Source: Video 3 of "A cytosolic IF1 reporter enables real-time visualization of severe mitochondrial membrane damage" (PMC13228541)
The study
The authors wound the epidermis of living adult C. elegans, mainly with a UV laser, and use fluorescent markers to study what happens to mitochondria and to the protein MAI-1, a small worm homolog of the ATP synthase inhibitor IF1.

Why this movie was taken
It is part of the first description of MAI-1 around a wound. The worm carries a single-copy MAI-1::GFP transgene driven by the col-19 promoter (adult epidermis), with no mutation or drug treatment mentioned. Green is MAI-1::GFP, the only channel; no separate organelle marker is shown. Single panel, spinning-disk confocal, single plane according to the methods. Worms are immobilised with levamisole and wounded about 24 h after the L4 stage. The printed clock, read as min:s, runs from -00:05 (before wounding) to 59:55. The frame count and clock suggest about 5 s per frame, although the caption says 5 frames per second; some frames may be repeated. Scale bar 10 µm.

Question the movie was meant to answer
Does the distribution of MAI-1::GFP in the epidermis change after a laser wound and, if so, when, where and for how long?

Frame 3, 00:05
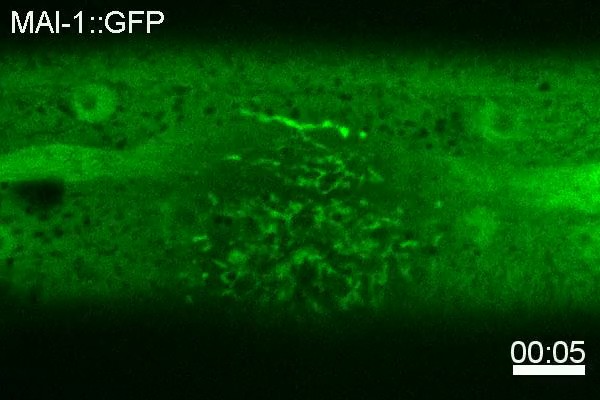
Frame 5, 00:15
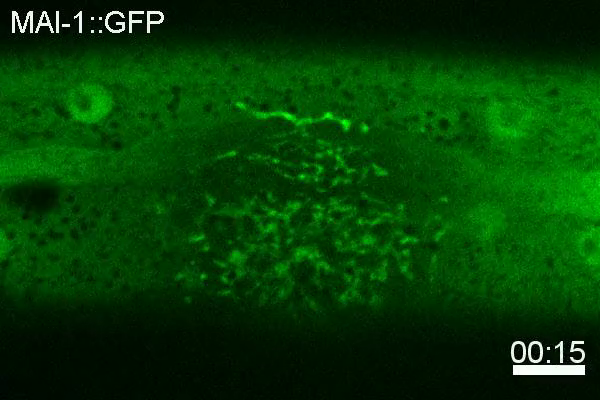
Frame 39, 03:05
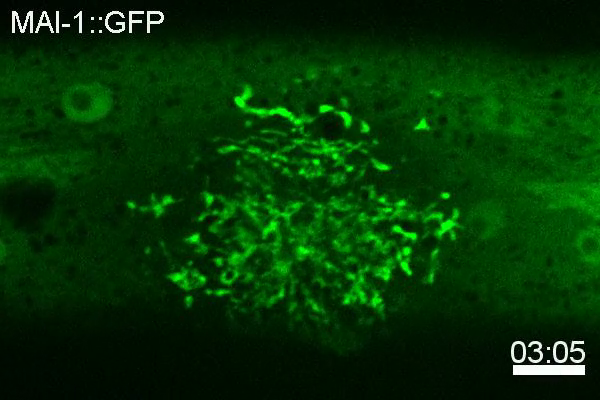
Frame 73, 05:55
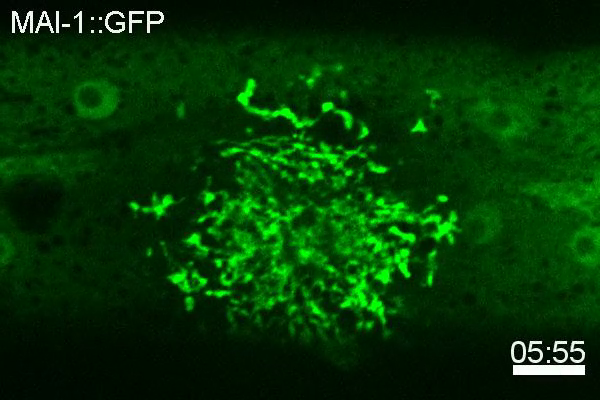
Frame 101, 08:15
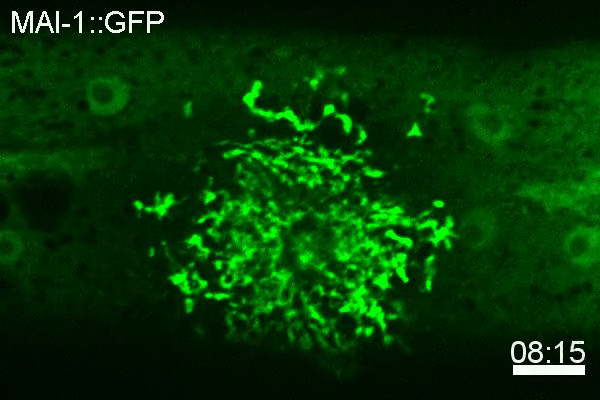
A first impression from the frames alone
Organelles that capture MAI-1 stay long and branched, while those without it look small and round. Seen: many labelled structures remain threads, branches and networks for the hour, although they lie nearest the injury, while the unlabelled dark profiles farther out are mostly round. Established: depolarisation and calcium overload commonly fragment mitochondria, and IF1 in other systems can affect ATP synthase dimers and cristae. Inference: MAI-1 binding may preserve shape, or severe injury may arrest the fission machinery before it acts. Negative contrast in a single plane may hide thin unlabelled threads.

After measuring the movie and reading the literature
Labelled mitochondria stay thread-like while neighbours round up
Beside a laser wound in worm skin, mitochondria that take up MAI-1 mostly keep a thread or net outline while unlabelled neighbours become round within about 40 seconds; a likely but untested reason is that the labelled ones have burst and can no longer swell.

The test that would settle the cause, mitochondrial shape in worms lacking MAI-1, is not available here, and the nearest substitute came out undecided. What follows is therefore a firm observation with an unproved explanation.

After a laser wound, MAI-1::GFP settles on threads and nets that remain recognisable for an hour, while small dark profiles outside are mostly round. Video 3 alone is moderate evidence: labelled objects have a long tail of threads, but median aspect ratios barely differ, bright objects merge, and the dark mask is noisy.

Video 4 gives an independent outer-membrane marker. In that one animal, mitochondrial area in round objects went from 11% to 46% outside the MAI-1 zone by 40 s, against 5% inside; at 300 s it was 40% and 2%. MAI-1 was on threads at 0 s, before neighbours rounded. Labelled networks did shorten too. Across whole-field wounds with an IF1-family protein, the split is seen in 3 of 4; cytosolic human IF1 is unclear. In Video 7 a labelled organelle is compact.

My preferred reading is that opened mitochondria cannot swell, leaving a thread-shaped scaffold that MAI-1 marks. Round bodies in Video 1 keep their matrix marker. Under cold stress without the transgene, matrix-empty mitochondria look branched and matrix-filled ones round. By eye, Video 2 without the transgene is similar. Its measurement is not: the round fraction ends lower in the emptied area, but it began lower and rose more steeply, and TOMM-20 length fell further there. I put this reading at about 55%.

MAI-1 protection is not excluded. Early-labelled patches kept their pattern and late-labelled ones did not, which fits either reading, and endogenous MAI-1 was present throughout. Laser fixation also remains possible. Arrest of DRP-1 fission is unlikely, because wound rounding does not need DRP-1 (PMC7044169).

The source paper shows the split in Fig. 2 and mentions tubular labelled structures and preserved scaffolds, but in the parts I read it does not state or measure the contrast. Figs 3-8, S2, S4 and S5 were not opened. Fu et al. described the rounding of surrounding mitochondria using a matrix marker. What remains new is modest: near these wounds, a thread-like outline is not a sign of a healthy mitochondrion.

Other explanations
1) MAI-1 binding preserves shape (about 18%). For: early-labelled patches keep shape best, late-labelled do not, as this rival predicts; endogenous MAI-1 is present in all controls. Against: a similar picture by eye without the transgene; in Video 5 left threads persist at 45-90 s while cMAI-2 signal is faint. Test needed: mai-1 null; no shape data found. 2) Laser or heat fixation of the zone (about 15%). For: immediate, local. Against: labelled organelles shift and thicken for an hour; cold stress gives a similar split without laser (one image). Test needed: electron microscopy or mobility of membrane proteins. 3) Arrested DRP-1 fission (about 4%). Against: wound fragmentation is DRP-1 independent (PMC7044169). Fig. S3C drp-1 wounds show labelled, often blob-like organelles but no outside marker. 4) Imaging effect only (about 8%): merging, saturation and negative contrast inflate the main-movie contrast; unlikely alone because TOMM-20 in Video 4 shows it.

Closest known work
Nearest opened: PMC7044169, Fu et al. 2020 (passages): wounds round the surrounding epidermal mitochondria, reversibly, DRP-1 independent, through MIRO-1 and Ca2+; the local network was called destroyed, seen with a matrix marker. Left as new: the labelled scaffolds near the wound keep a thread outline while the neighbours round. PMC13228541 (source, opened): shows this in Fig. 2 without stating the contrast. PMC13627768 (opened, passages): Ca2+-driven osmotic pearling, no wound comparison seen. PMC12211560 (opened, passages): inner-membrane folding sets sphere v tubule. Openings of abstracts only: PMC5762872 (depolarised mitochondria become globular without fission), PMC9870916 (IF1 loss sensitises to permeability transition).

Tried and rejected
First main-movie mask: no useful aspect-ratio difference; repeated with averaged frames, contrast only in the long tail. Expected late-labelled patches to keep shape before MAI-1 arrived; they did not, so that argument against MAI-1 protection failed. Video 2 measurement did not confirm the by-eye reading and TOMM-20 length opposed it. Lipid droplets may explain some dark profiles, since some predate the wound, but in Video 4 round TOMM-20 rings appear after it. Searches on osmotic shape change and emptied shells found no paper stating the split; titles and abstracts only.

